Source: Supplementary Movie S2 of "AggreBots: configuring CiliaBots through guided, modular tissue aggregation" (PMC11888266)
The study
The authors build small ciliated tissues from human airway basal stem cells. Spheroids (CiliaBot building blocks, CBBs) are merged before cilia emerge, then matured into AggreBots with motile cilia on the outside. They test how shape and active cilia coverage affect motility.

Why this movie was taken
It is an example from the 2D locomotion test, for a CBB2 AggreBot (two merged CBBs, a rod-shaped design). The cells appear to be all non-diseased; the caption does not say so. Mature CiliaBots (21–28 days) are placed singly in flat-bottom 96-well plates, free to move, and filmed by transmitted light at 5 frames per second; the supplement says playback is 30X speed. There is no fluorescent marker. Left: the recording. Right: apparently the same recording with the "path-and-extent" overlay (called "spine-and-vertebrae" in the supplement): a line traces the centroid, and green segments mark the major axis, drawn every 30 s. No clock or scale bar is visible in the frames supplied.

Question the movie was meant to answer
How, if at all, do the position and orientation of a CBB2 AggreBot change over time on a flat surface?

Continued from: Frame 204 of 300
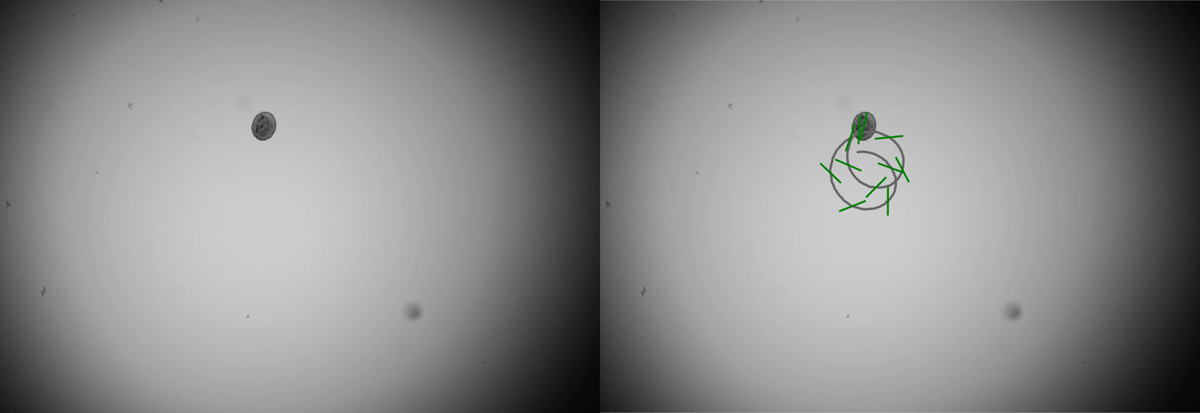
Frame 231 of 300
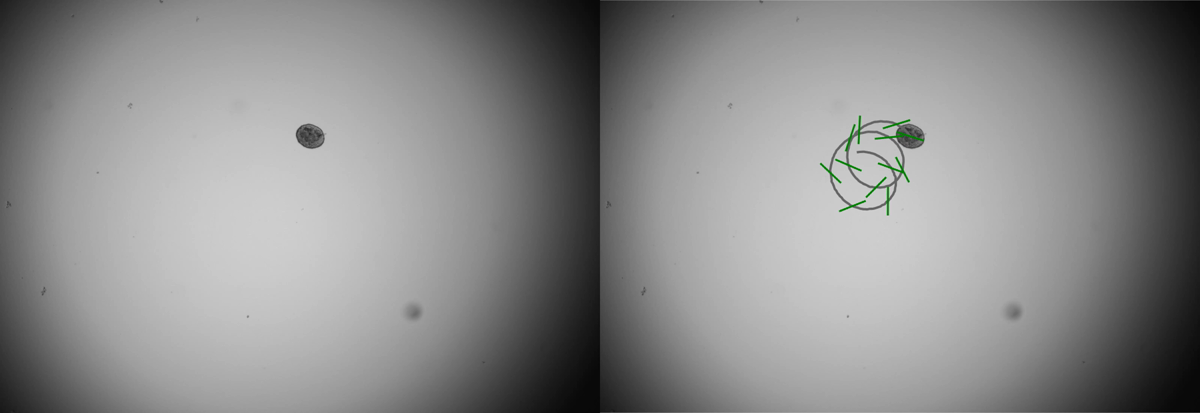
The AggreBot's cilia keep driving the same turn through the near side of its third lap, where the path again lies outside the second. The tissue travels about 1.8 body lengths and rotates clockwise by roughly 95 degrees. The marginal tag swings with the long axis, the newest completed axis mark follows the last by about 70 degrees, and heading stays about 40 degrees off the axis. The built-in push and twist therefore remain much the same.

The new arc lies roughly half a body length outside its second-lap counterpart, in broadly the same direction as the first shift. Repeated displacement supports a drifting centre, though this step looks smaller than the earlier 0.7–0.9, so the drift may not be steady. A push of about a tenth of the swimming speed would suffice, and the pace shows it: the tissue eases off as its heading swings away from the direction of the shift, as on this side of the second lap.

The out-of-focus particle moves at a comparable slow rate, roughly opposite to the shift, but the sharply focused particle creeps across it. Neither moves with the centre, so a slight slope, flow confined near the tissue, or a directional bias in drag are all still open.

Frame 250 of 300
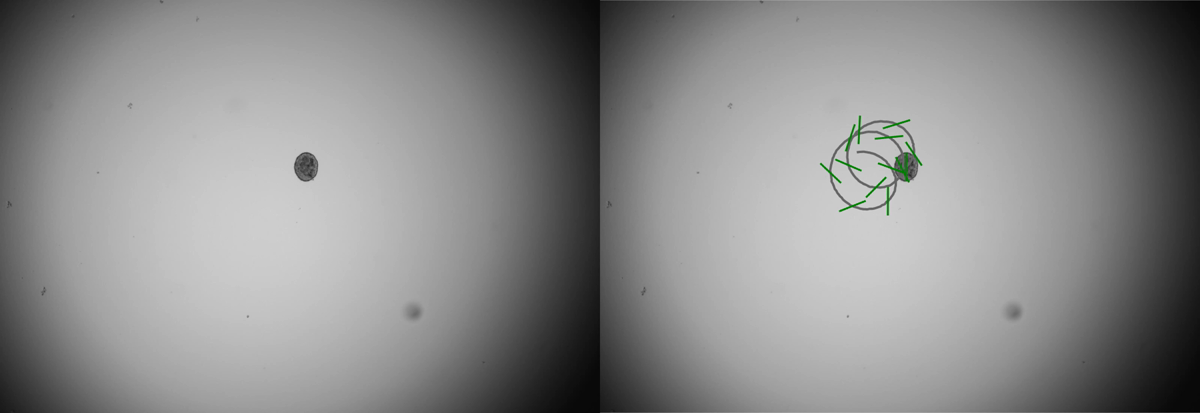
The AggreBot's cilia hold the same oblique push round the flank of the third lap, but with a slightly tighter turn. It travels about 1.15 body lengths and rotates clockwise by roughly 70 degrees, about 10% faster turning than in the first lap, while its pace sinks to a low again on this heading. The marginal tag turns with it, the newest completed axis mark lies a little over 70 degrees beyond the last, and the heading swings back to more than 45 degrees off the axis. More torque, less thrust or a change in floor drag could each tighten the circle.

The tissue is now closing on its second-lap path and cutting inward, about to cross it with its heading turned some 30–40 degrees further. The second lap met the first in much the same way. This meeting point lies roughly 0.4 body length from that one, in the direction the circle has been shifting, so drift of a slowly shrinking circle fits.

The faint particle has slowed to about a tenth of the tissue's pace, while the circle keeps moving. Its flow is therefore unlikely to be what shifts the centre.

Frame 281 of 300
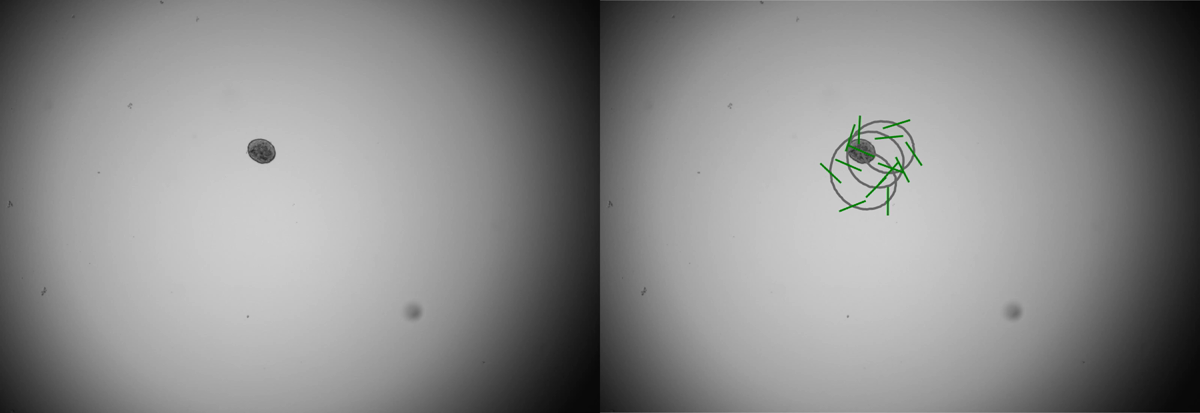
The AggreBot's cilia hold the same push and twist as it rounds the far side of its third lap. It travels about 1.9 body lengths without pausing and rotates clockwise by roughly 115 degrees. The marginal tag and dark interior features turn together, and the heading stays nearly 50 degrees off the axis. The pace is again lowest early in this stretch, against the shift, and recovers as the tissue turns back.

After crossing inside the second lap, the new far side lies about 0.65 body length from its counterpart, shifted in broadly the same direction as the near side. The circle has therefore moved again, by a somewhat smaller step than before. It is slightly smaller than the second and more than 10% smaller than the first, because the tissue now turns a little faster and travels a little slower. This supports a wandering centre and a largely preserved ciliary bias, but not its cause: the faint particle has changed course while the shift has kept its direction, which argues against a shared current.

The AggreBot now covers its starting spot after roughly 18 body lengths of travel and nearly two and three-quarter turns. Sustained ciliary work has produced little net displacement because turning folds the path back on itself.

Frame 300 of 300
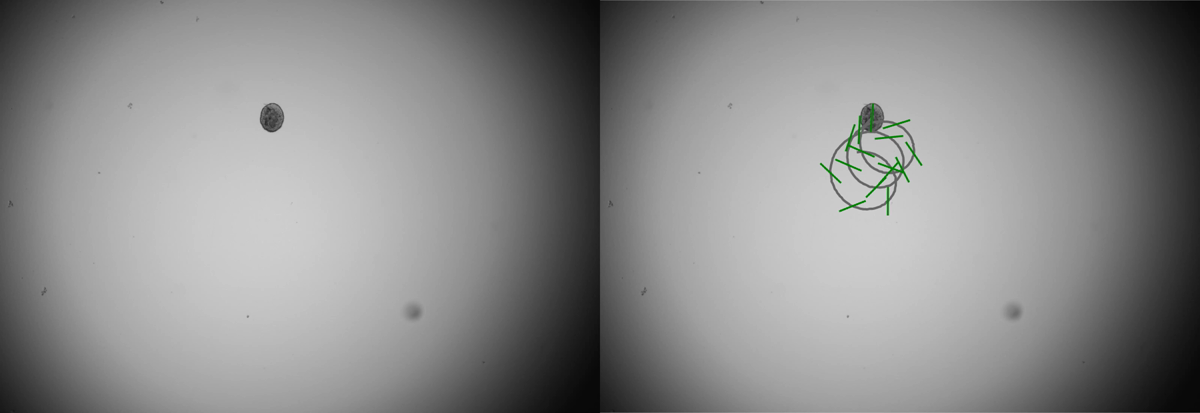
The AggreBot's cilia keep their off-centre push to the end, carrying it up the flank of the loop beyond the third far side. It travels about 1.2 body lengths and turns clockwise by roughly 70 degrees, with the marginal tag swinging round alongside the long axis. The heading remains just under 50 degrees off the axis.

The tissue has just crossed the path from one lap earlier and lies slightly outside it, still heading outward. It did the same a lap ago, so the centre is probably still wandering in the same broad direction. A weak push fixed in the well fits best, because the pace has risen and fallen with heading in every lap; whether that is flow at the tissue, a slope or something else is not shown. Covering the starting spot was therefore a passing overlap, not a return.

Overall, nearly 2.9 turns and about 19 body lengths of travel leave this tissue only about 1.3 body lengths from its start. Its ciliary bias lasts through all seven and a half minutes, judging by the axis marks, with only a slight tightening, but the responsible ciliary pattern remains unseen.

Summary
This AggreBot is human airway epithelium with motile cilia on its outside. Viscosity stops it almost at once when pushing ceases, so its path records the summed thrust of cilia that are not resolved here. By the 30 s axis marks, the movie covers about seven and a half minutes.

The tissue never visibly pauses or reverses. It swims at roughly 2.6 body lengths per minute and turns clockwise about 67–73° per 30 s, reaching a half-turn shortly before frame 61 (about 1.4 min) and a full rotation by frame 111 (2.7 min). It turns as one rigid body, with its heading some 35–50° off its long axis, so the ciliary push is probably off-centre and fixed in the tissue.

Successive loops do not overlap, because their centre shifts in broadly one direction (frames 133, 204, 300). The pace also depends on heading: up to 20% faster with the shift than against it in the first lap. A weak, steady push fixed in the well, about 9% of the swimming speed, accounts for both. The turns also tighten by about 13%, through slightly faster turning and slightly slower travel. By frame 300 the tissue has made nearly 2.9 turns and travelled about 19 body lengths, yet lies only about 1.3 from its start.

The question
Position and orientation both change continuously and together: this CBB2 AggreBot circles clockwise as viewed, with a wandering centre, and makes little net progress. The movie answers this clearly for this individual. Frame 61 shows the half-circle, frame 133 the first loop failing to close, frame 204 the second loop displaced again, and frame 300 the third loop's return displaced once more. The axis marks show regular turning throughout.

Two companion movies help. A UniBot of cells from primary ciliary dyskinesia (S6) neither travels nor visibly turns, which supports beating cilia as the motor, although it is a smaller body in another well. Another two-unit AggreBot (S10), equally rounded, also circles with a shifting centre, but counterclockwise. Circling is therefore not unique to this tissue, and the two do not share one handedness.

The movie answers only partly why. Cilia are unseen, so coverage and beat direction cannot be separated, and the cause of the drift is not shown.

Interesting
1. The tissue travels obliquely to its long axis throughout. Its fusion axis may not set the direction of thrust; ciliary patches or beat orientation may do so instead. In Anthrobots, related motile airway spheroids, circular swimmers mostly have polarized ciliary coverage (PMC10811512). I am confident of the angle, but not of the cause. High-speed imaging of beating, then staining cilia in the same tissue, would test this.

2. The two-spheroid body is only about 1.2 times longer than wide, with no waist. Fusion may have continued into rounding, weakening any steering by shape; a tilted rod is an alternative, though S10 shows a similar ratio. Confidence is moderate. Side views, and labelling each spheroid before merging, would distinguish these.

3. The loop centre shifts steadily, by about 0.7–0.9 and then 0.5–0.65 body length per turn. I am confident that a steady, heading-independent velocity is present, but not of its source. A faint out-of-focus particle slows several-fold and changes course while the shift persists, and a sharply focused particle creeps roughly across it, so a simple shared current is unlikely. A slight slope or flow confined near the tissue remain possible. Beads beside the tissue, a cilia-arrested AggreBot in the same well and a rotated plate would separate them.

